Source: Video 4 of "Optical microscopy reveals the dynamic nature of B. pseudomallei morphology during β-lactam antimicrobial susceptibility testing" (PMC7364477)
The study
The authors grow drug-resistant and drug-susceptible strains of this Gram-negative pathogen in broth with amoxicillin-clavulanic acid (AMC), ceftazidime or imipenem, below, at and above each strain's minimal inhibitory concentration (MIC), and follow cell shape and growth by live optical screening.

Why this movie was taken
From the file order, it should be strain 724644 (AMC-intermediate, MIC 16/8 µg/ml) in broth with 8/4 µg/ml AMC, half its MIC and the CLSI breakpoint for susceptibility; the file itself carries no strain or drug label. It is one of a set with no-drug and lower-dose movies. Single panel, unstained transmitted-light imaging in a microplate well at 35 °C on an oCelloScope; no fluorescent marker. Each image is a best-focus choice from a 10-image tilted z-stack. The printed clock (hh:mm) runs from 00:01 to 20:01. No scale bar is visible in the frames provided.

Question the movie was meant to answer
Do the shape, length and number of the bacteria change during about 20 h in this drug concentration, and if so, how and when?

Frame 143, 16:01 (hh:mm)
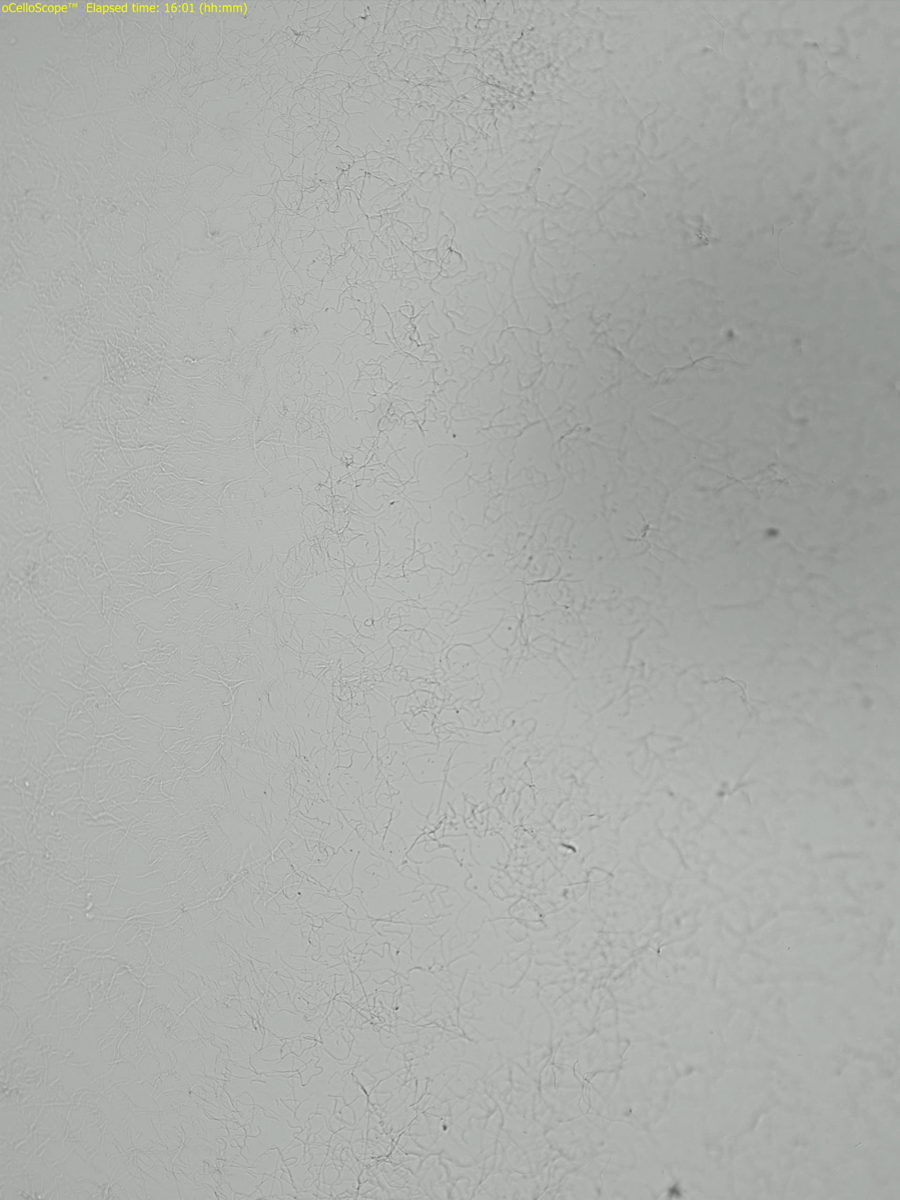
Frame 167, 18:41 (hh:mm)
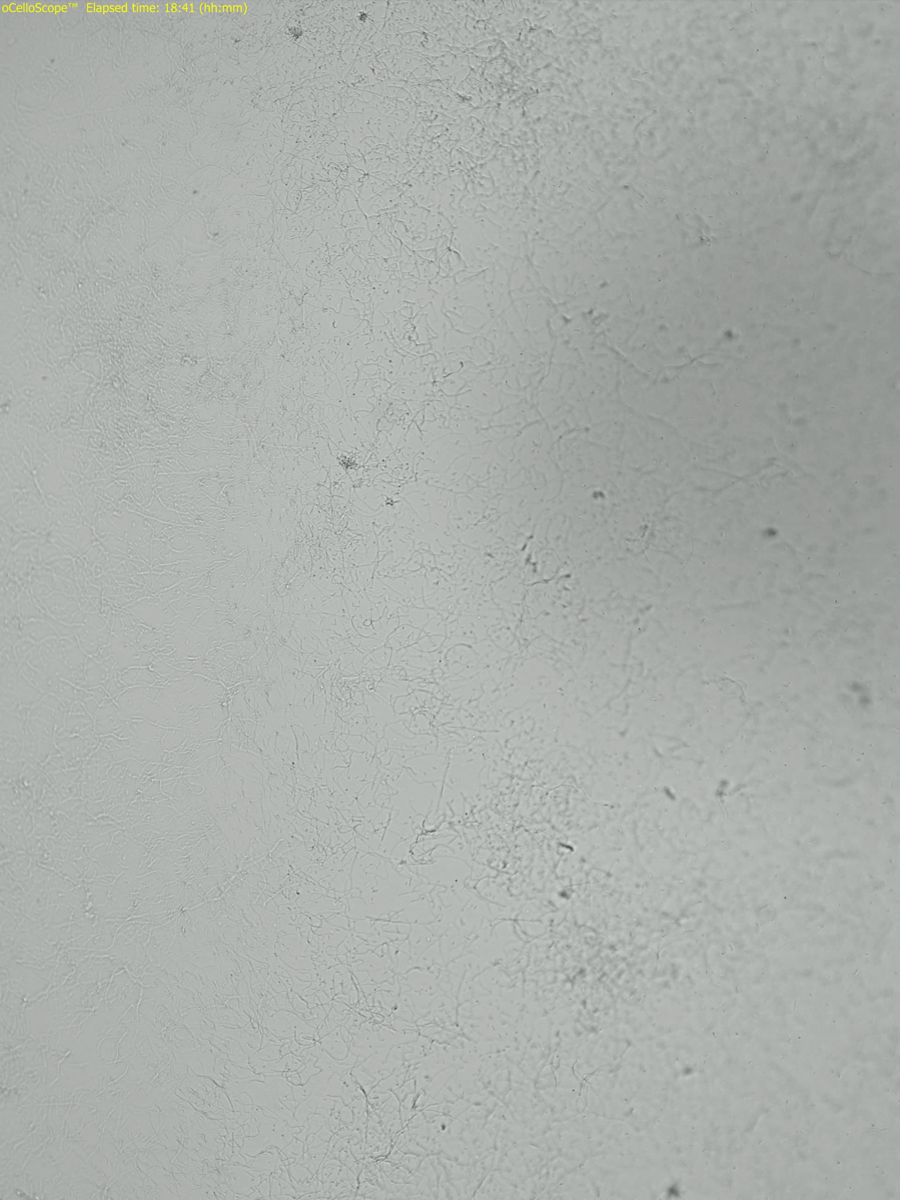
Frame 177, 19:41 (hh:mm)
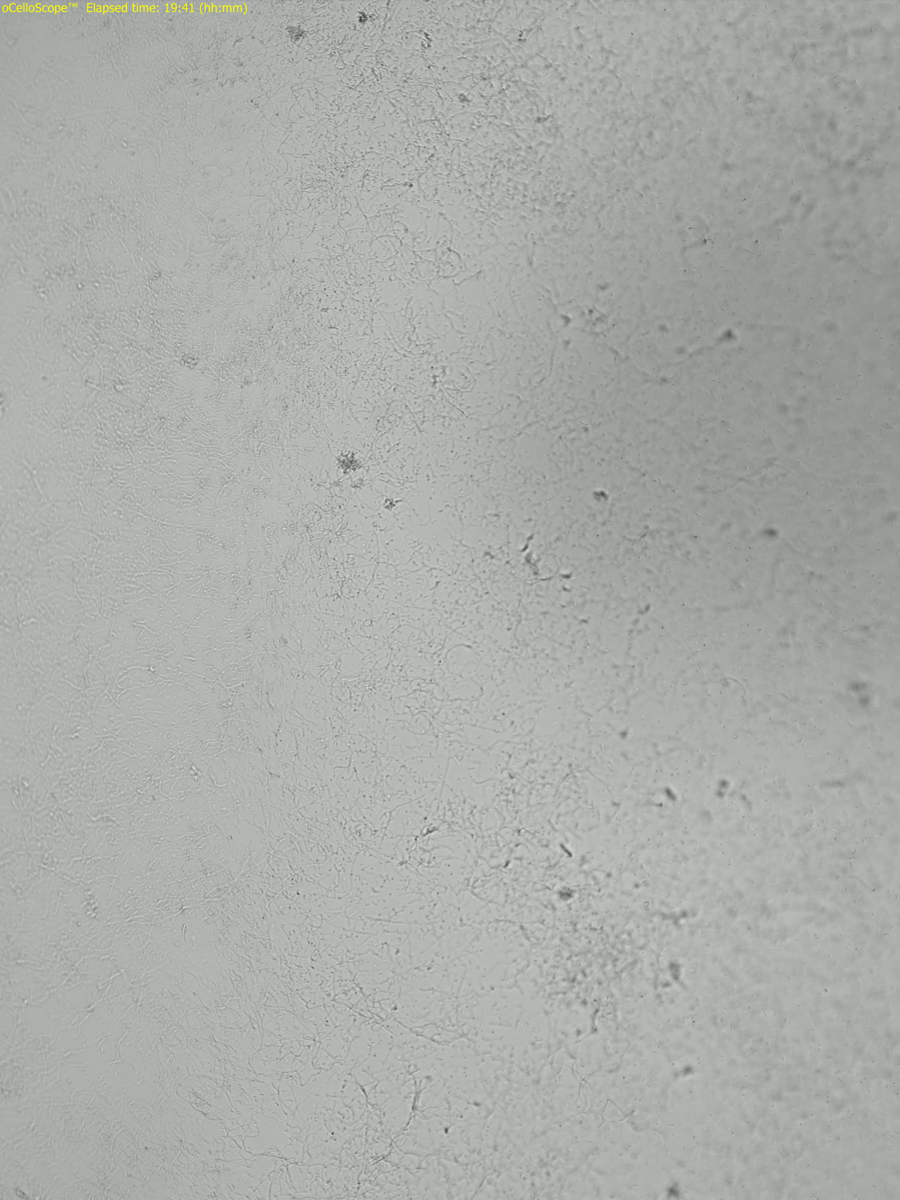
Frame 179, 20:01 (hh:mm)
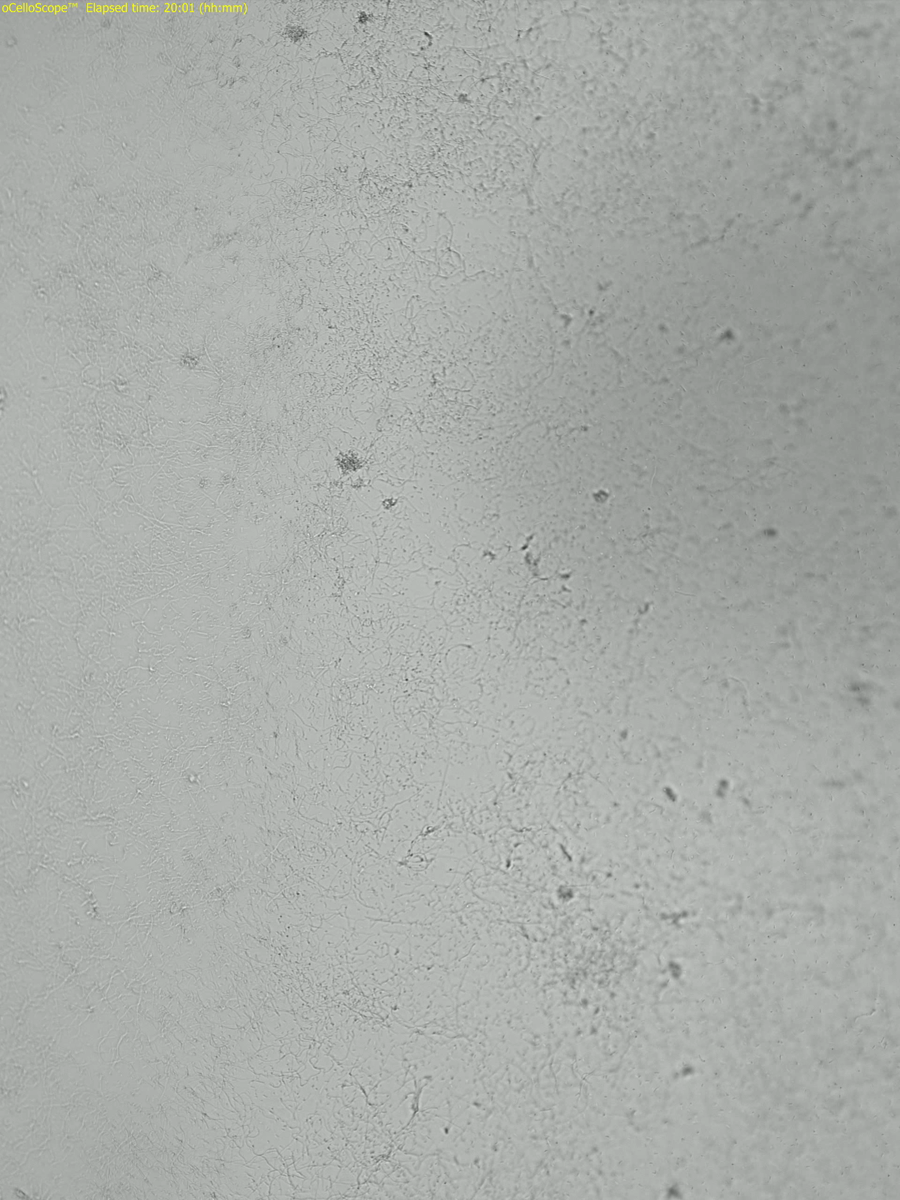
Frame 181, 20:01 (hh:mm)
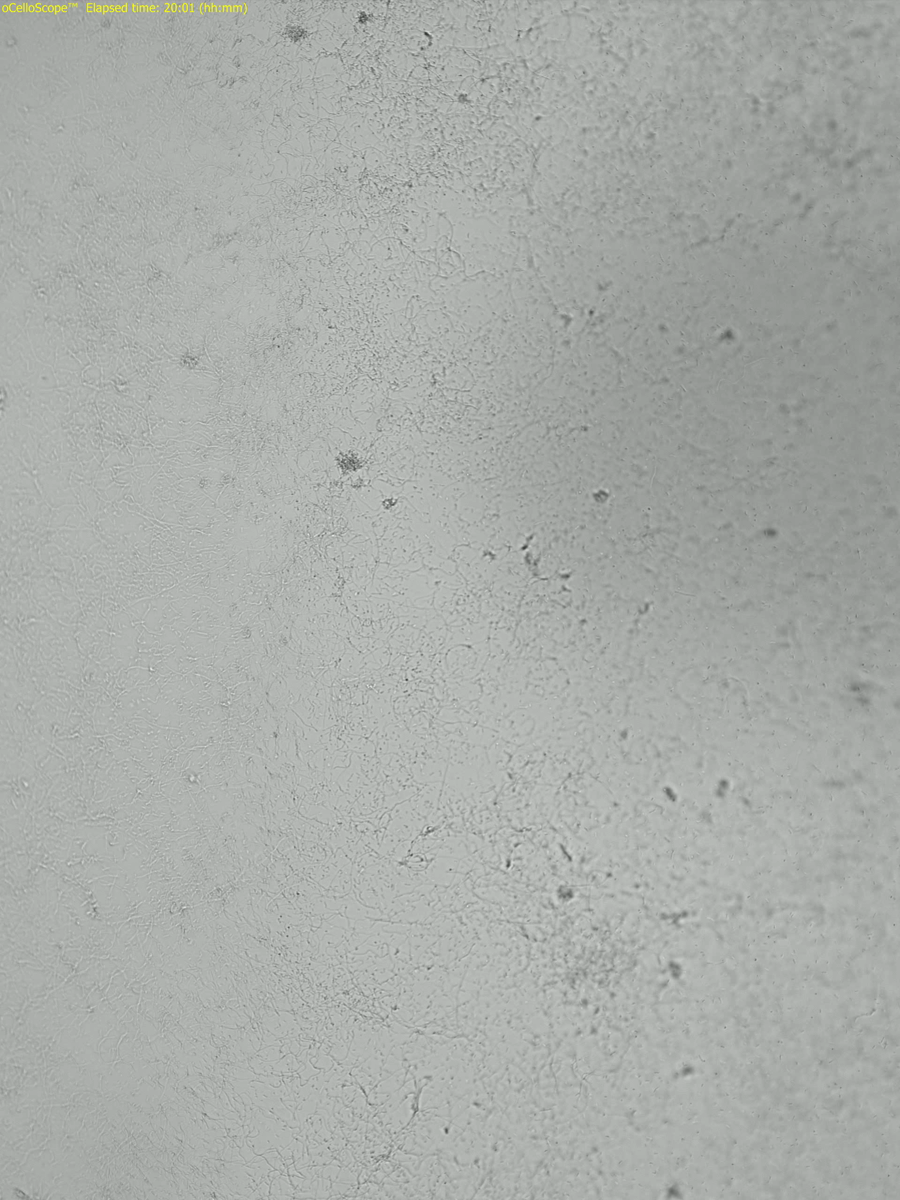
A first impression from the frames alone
Old filaments seem to vanish locally just as a granular layer of short pieces replaces them. Frames: the central strand and the remains of the lower star-shaped knot can be traced for hours, to about frames 165-167. Over the last 80 min or so they become broken or hard to trace, while specks spread over the same ground, most strongly between frames 175 and 179. The notes stress that old filaments persist, so this late local loss is under-described. Inference: some arrested filaments may regain septation and split into short cells in place; they may lyse or be degraded once neighbours regrow; or new cells may simply cover them. In-place splitting would mean the apparent ghosts are a reservoir of survivors, contrary to the idea that only separate founder cells regrow. Septa are not resolved, and a focus change contributes to some of the late steps.

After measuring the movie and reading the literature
Late small cells mostly overlie surviving old filaments
Late in a Burkholderia culture held below the inhibitory drug level, many short cells appear while most tracked stretches of the old drug-made filaments can still be detected beneath them, so general splitting of filaments into short pieces is not supported, although one out-of-focus strand does fade and rare splitting is not excluded.

What could not be tested comes first: without the z-stack, an intact strand at another height cannot be shown, and nothing in the movie marks septa, ancestry or viability. The count is one field of one movie.

At half the inhibitory dose of amoxicillin-clavulanate, the bacteria grow into a mesh of long undivided filaments; late on, short cells multiply. The first reader saw strands disappear as specks took over, and suggested that filaments split in place.

The short cells are real. Spots in the in-focus band rise from 685 at frame 136 to 2191 at frame 180, starting near frame 145. The abruptness is partly sampling: frames 164-181 are six exposures.

General disappearance is not confirmed. At frame 180, 95% of 270 band segments, 87% of 102 on the right and 93% of 44 on the left keep over half of their contrast; a shifted image gives 31-36%. The mean contrast of 0.97 is an upper value because specks raise the null from 0.26 to 0.45; a harsh correction gives about 0.70. Other measures show modest extra loss: slope 0.62 against 0.68-0.72 for a matched lag backwards, gaps 0.088 against 0.060 backwards and 0.051 in simulated overlay. One forked, defocused strand fades to about 0.75, with 9 of 11 segments still over half. Lysis, defocus and movement cannot be separated there.

Placement of specks mostly argues against splitting. In frames 166-180, after removing the baseline of filament knots, 28-31% of added spots lie on old tracks (429 of 1506 at frame 180), against about 33% by chance; spots new since the last exposure give 35%, within the null range. Two results go the other way: uncorrected new spots are at 41%, and the earliest added spots are enriched (74 of 126 at frame 145; 73 of 175 at 151) (arithmetic). Cells shed by a few filaments, cells caught on them, or brighter knots would all do this.

Other movies do not settle it: none of five gives a usable test. MOESM7, probably another strain lysing in ceftazidime, shows that the contrast measure falls (to 0.09) when filaments go, but movement contributes.

The paper already reports late replication of non-elongated cells at about 18 h and labels Fig. 2a filaments to normal cells. It does not describe the fate of individual filaments. What remains is small: in this field, short cells are mainly added over filaments that can still be traced. That they come from separate founders is inference; rare division of filaments remains open.

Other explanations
(a) In-place septation followed by dispersal, as the main source of specks in 165-181: about 8%; by a minority of filaments, mostly earlier (145-157): about 15%. For: early on-track enrichment, 3-4 points excess gaps. Against: no on-track excess in 166-180 and persistence of most segments; contrast alone would not reveal pieces that stay in line, but no bead rows are resolved in the enlargements.
(b) Lysis or degradation of some filaments: about 20% for the forked strand, lower field-wide. For: 0.73-0.77 contrast, lost side branches. Against field-wide: lysing MOESM7 drops to 0.09-0.3; but that comparison is imperfect, being another strain and drug, with much movement (0.47-0.59 already at the nearest exposures).
(c) Defocus or height change at the forked strand: about 50% as a main contributor; it needs the z-stack.
(d) Held frames make the steps look abrupt: shown; does not create the specks.

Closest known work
Nearest opened: PMC7364477 (source): same movie, reports late short-cell replication; does not say if filaments split or persist. What is left is a descriptive measurement that most tracked segments persist in this one field. PMC4632676 (opened, passages): E. coli beta-lactam filamentation on the same instrument; area growth and elongation are confused; late regrowth over filaments not addressed in those passages. Not opened, search abstracts only: PMC5061873 (E. coli FtsZ-deprived filaments divide into normal-length cells at all potential sites when FtsZ returns; the mechanism proposed by the first reader, in another setting), PMC9233674 (some UPEC filaments initiate division, others do not survive), PMC10333910 and PMC7082316 (beta-lactam filamentation and lysis). Chen et al. on reversible filamentation in ceftazidime: only as cited by the source.

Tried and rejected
Pattern slope, track contrast with shifted null, gaps against simulated overlay, speck placement, other movies. Rejected: raw on-track share of specks as evidence for splitting, since 0.84-0.85 of spots are on tracks before any growth (filament knots); MOESM3 as a repeat, as its null is 0.93. Corrected from my first draft: MOESM7 is most likely MSHR1655 in ceftazidime, not AMC at MIC; backward comparisons are now lag-matched; the rising null, right-side 87%, raw new-spot enrichment and early enrichment are now stated. Three literature searches found no paper on this precise event.

